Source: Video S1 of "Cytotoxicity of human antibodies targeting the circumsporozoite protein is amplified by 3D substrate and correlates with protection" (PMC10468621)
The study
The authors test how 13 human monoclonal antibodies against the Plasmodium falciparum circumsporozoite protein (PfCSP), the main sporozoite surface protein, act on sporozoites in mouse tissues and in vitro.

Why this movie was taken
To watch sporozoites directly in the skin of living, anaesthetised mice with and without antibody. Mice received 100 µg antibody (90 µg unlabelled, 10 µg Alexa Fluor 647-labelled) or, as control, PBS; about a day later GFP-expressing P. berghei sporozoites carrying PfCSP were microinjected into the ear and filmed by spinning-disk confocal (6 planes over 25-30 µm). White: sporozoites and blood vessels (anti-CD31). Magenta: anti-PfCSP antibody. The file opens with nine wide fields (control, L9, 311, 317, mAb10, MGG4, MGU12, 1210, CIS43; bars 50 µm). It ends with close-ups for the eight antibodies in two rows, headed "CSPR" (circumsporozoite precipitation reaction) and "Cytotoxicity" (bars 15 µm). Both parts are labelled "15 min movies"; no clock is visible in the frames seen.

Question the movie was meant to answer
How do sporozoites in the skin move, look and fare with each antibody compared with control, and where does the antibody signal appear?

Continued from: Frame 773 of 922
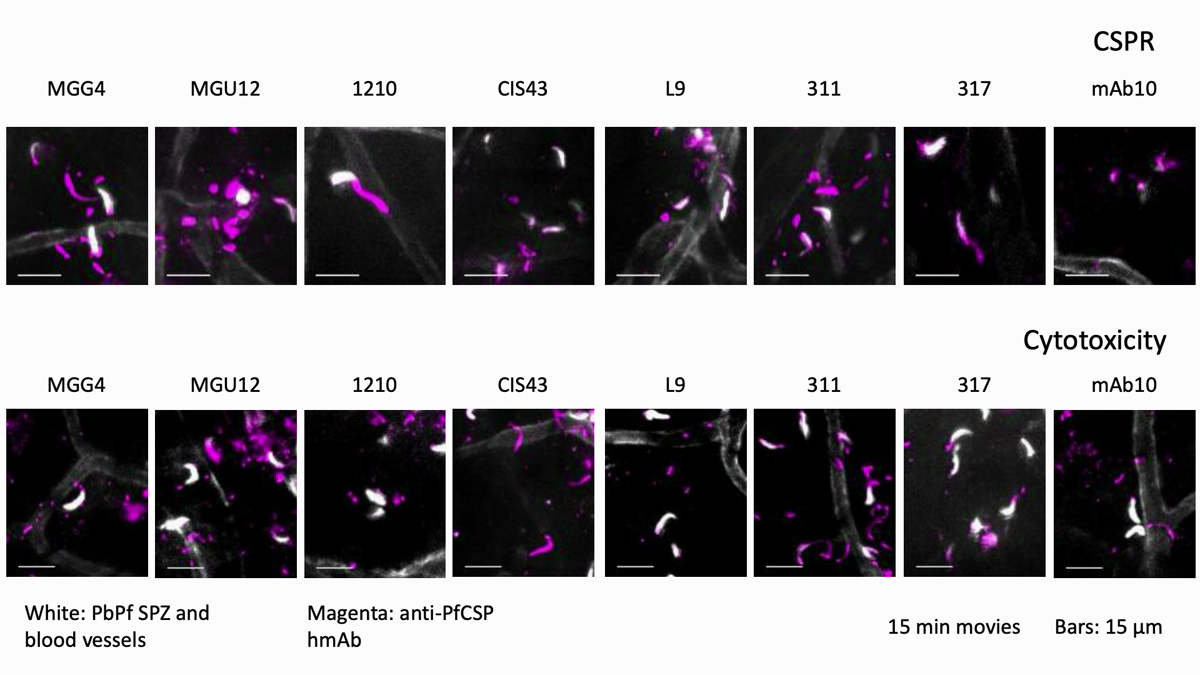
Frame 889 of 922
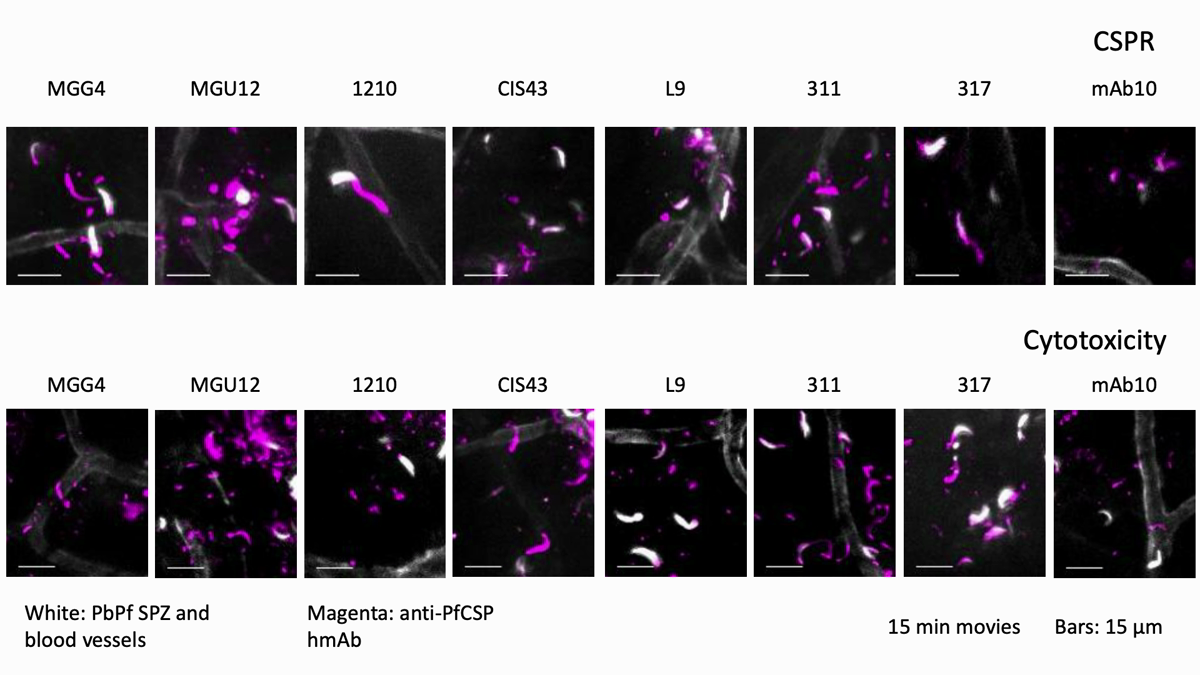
Sporozoites continue to lose GFP one cell at a time, and the order of events is now clear: arrest, an antibody cap, then GFP loss in place. In MGG4, the parasite that had been gliding freely stops beside the capillary, gains a cap, and fades within about 10 frames. In MGU12, a gliding parasite stops, caps and fades almost as fast, and antibody then spreads along its motionless outline. Neither regains GFP, so both probably died. In 311, a parasite near the capillary shortens away from its label and then goes dark where it lies. A 1210 cell also fades, but leaves only a small antibody spot, so departure from the imaged depth remains possible.

In 317, a parasite that glides up to a capped neighbour breaks into GFP-bright beads and an antibody-covered remnant, probably fragmenting rather than leaving a trail. Other 317 parasites stay GFP-bright against heavy antibody.

CIS43's two remnants stay fixed; bright crescents come alongside them and leave. Another 1210 parasite scarcely moves while staying GFP-filled, so arrest can occur without visible membrane failure. L9 and mAb10 parasites still relocate. One L9 crescent dims at the capillary and then shifts position, as expected of a live cell that moved in depth.

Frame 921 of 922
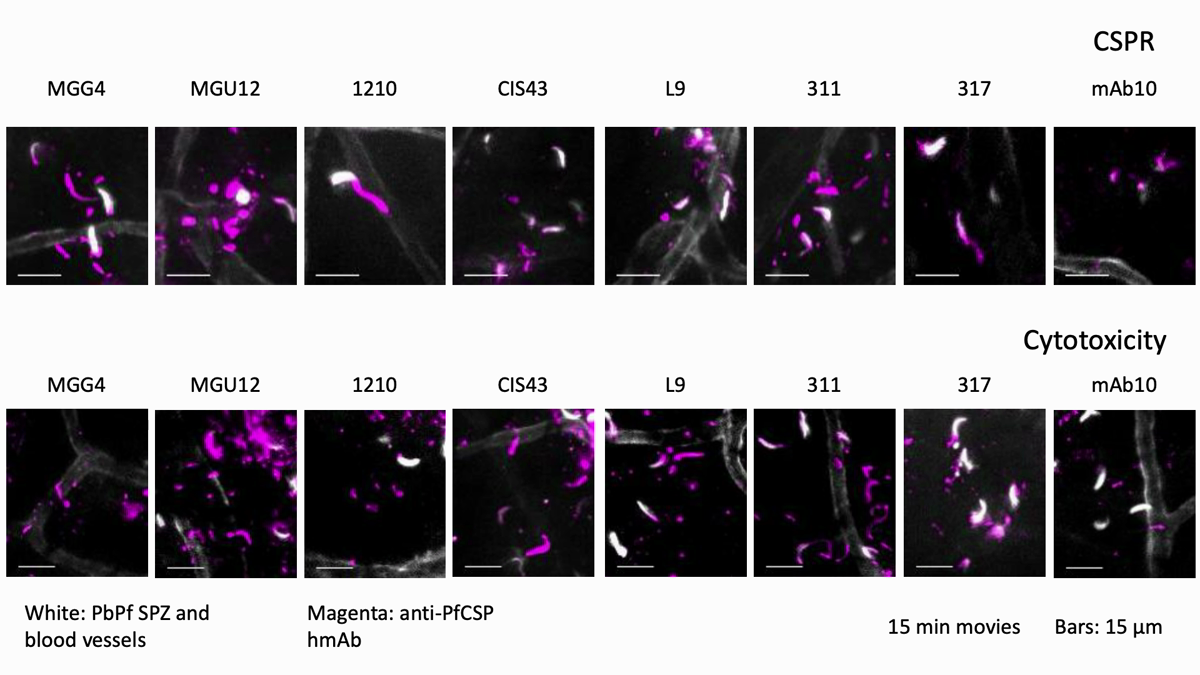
An L9-bound sporozoite probably dies here, while its neighbours keep gliding. Beside the capillary, a GFP-bright parasite with antibody at one end bends, straightens and stops; its GFP then dims in place over about 10 frames, and a straight, parasite-length antibody rod occupies its outline at the end. No bright cell is seen leaving it, so membrane failure fits better than escape from a cast, although the movie stops too soon to show that the rod persists. The L9 crescent that had dimmed at the capillary regains GFP and moves again, which shows why dimming needs to last before it can be called death. Other L9 crescents change position throughout.

The CIS43, MGG4 and MGU12 remnants remain fixed and GFP-poor. In 317, a bright parasite arrives near the beaded remnant while the heavily labelled cluster stays, so slowing is not shared by every cell. The 1210 parasite mainly reorients, mAb10 parasites relocate, and 311 hardly changes.

Overall, these antibodies can accompany CSP shedding, arrest and probable death, at different times in individual parasites. These selected close-ups cannot rank them.

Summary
Sporozoites glide through dermis by moving surface adhesins rearward and shedding CSP. Antibody already in the skin probably crosslinks that CSP into complexes, which the motor sweeps to the posterior end. In the wide fields (frames 1-307), control parasites redistribute without antibody signal but gradually settle: about a fifth of their GFP-bright area stays in place over ten frames at the start and about half at the end. Antibody deposits grow in place in treated skin, early in L9 and later in mAb10, while many GFP-filled parasites still move.

In the CSPR close-ups (309-615, then frozen), complexes form caps, beads and tails. MGG4 and CIS43 parasites pull out of their casts (about 350-460), whereas the 1210 parasite stays attached to a lengthening tail. In the cytotoxicity close-ups (617-921), single parasites stop, gain a cap and lose GFP in place over about 4-16 frames while parasite-shaped antibody remains: mAb10 and CIS43 by 773, MGG4, MGU12 and 311 by 889, L9 by 921. Neighbours stay GFP-bright. Stripping, slowing and probable death are therefore asynchronous, cell-by-cell outcomes. If each section's 15 min fills its roughly 306 frames evenly, one frame is about 3 s and each GFP loss takes roughly 10-45 s. The fastest control steps then exceed 1 µm/s, in line with published gliding at 1-3 µm/s (PMC4594146).

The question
The movie answers this partly. Antibody location is clearest: it builds up as deposits among treated parasites but not in the control (frames 1, 307), and as posterior caps, tails and parasite-shaped remnants (425, 541, 773, 921). Control parasites remain curved and GFP-filled, with many mobile and a growing share stationary. With antibody, some glide on, some shed complexes and escape, some pivot or stall (1210, some 317 cells), one 317 parasite breaks into beads (about 769-789), and some probably die. mAb10 deposits appear late, yet its close-up contains the first GFP loss (about 663-681). MGU12's wide field loses more than half of its GFP-bright area against about a fifth in the control, but death, vessel entry and movement in depth cannot be separated there.

Death rates and antibody ranking are not answered: fields are selected, one field per antibody is shown, and there is no control close-up. Slowing in treated fields must be judged against the control's own slowing.

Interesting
1. The 1210 tail grows from about 4 to 18 µm, roughly twice the parasite's GFP-filled length, by 615, while the parasite advances only some 8 µm between 425 and 541 and 3 µm after that. Rearward transport may continue while traction on tissue fails. Confidence: moderate. Test: track speed and tail growth together, adding cytochalasin D or using Fab fragments that cannot crosslink.

2. Casts and probable corpses look alike but arise differently. The MGG4 hook is left by a bright parasite that moves out (about 349-357); in the cytotoxicity fields GFP dims without the body moving and antibody then covers more of the outline (for example MGU12, 853-877). Confidence: high that the two sequences differ, moderate that the second is death, because GFP also dims and returns in some cells (L9, 881-901). The fixed 311 shapes present from 309 cannot be assigned. Test: image faster in three dimensions with a membrane-impermeant DNA dye.

3. Neighbouring parasites differ in fate: an L9 cell loses GFP while others keep moving (909-921). Death may depend on bound antibody, shedding success or motility history. Confidence: high for the difference, low for its cause. Test: track each cell's antibody load, speed and GFP, and compare parasites lacking the pore-forming protein SPECT2, which resist anti-CSP killing in other work (PMC11828480).

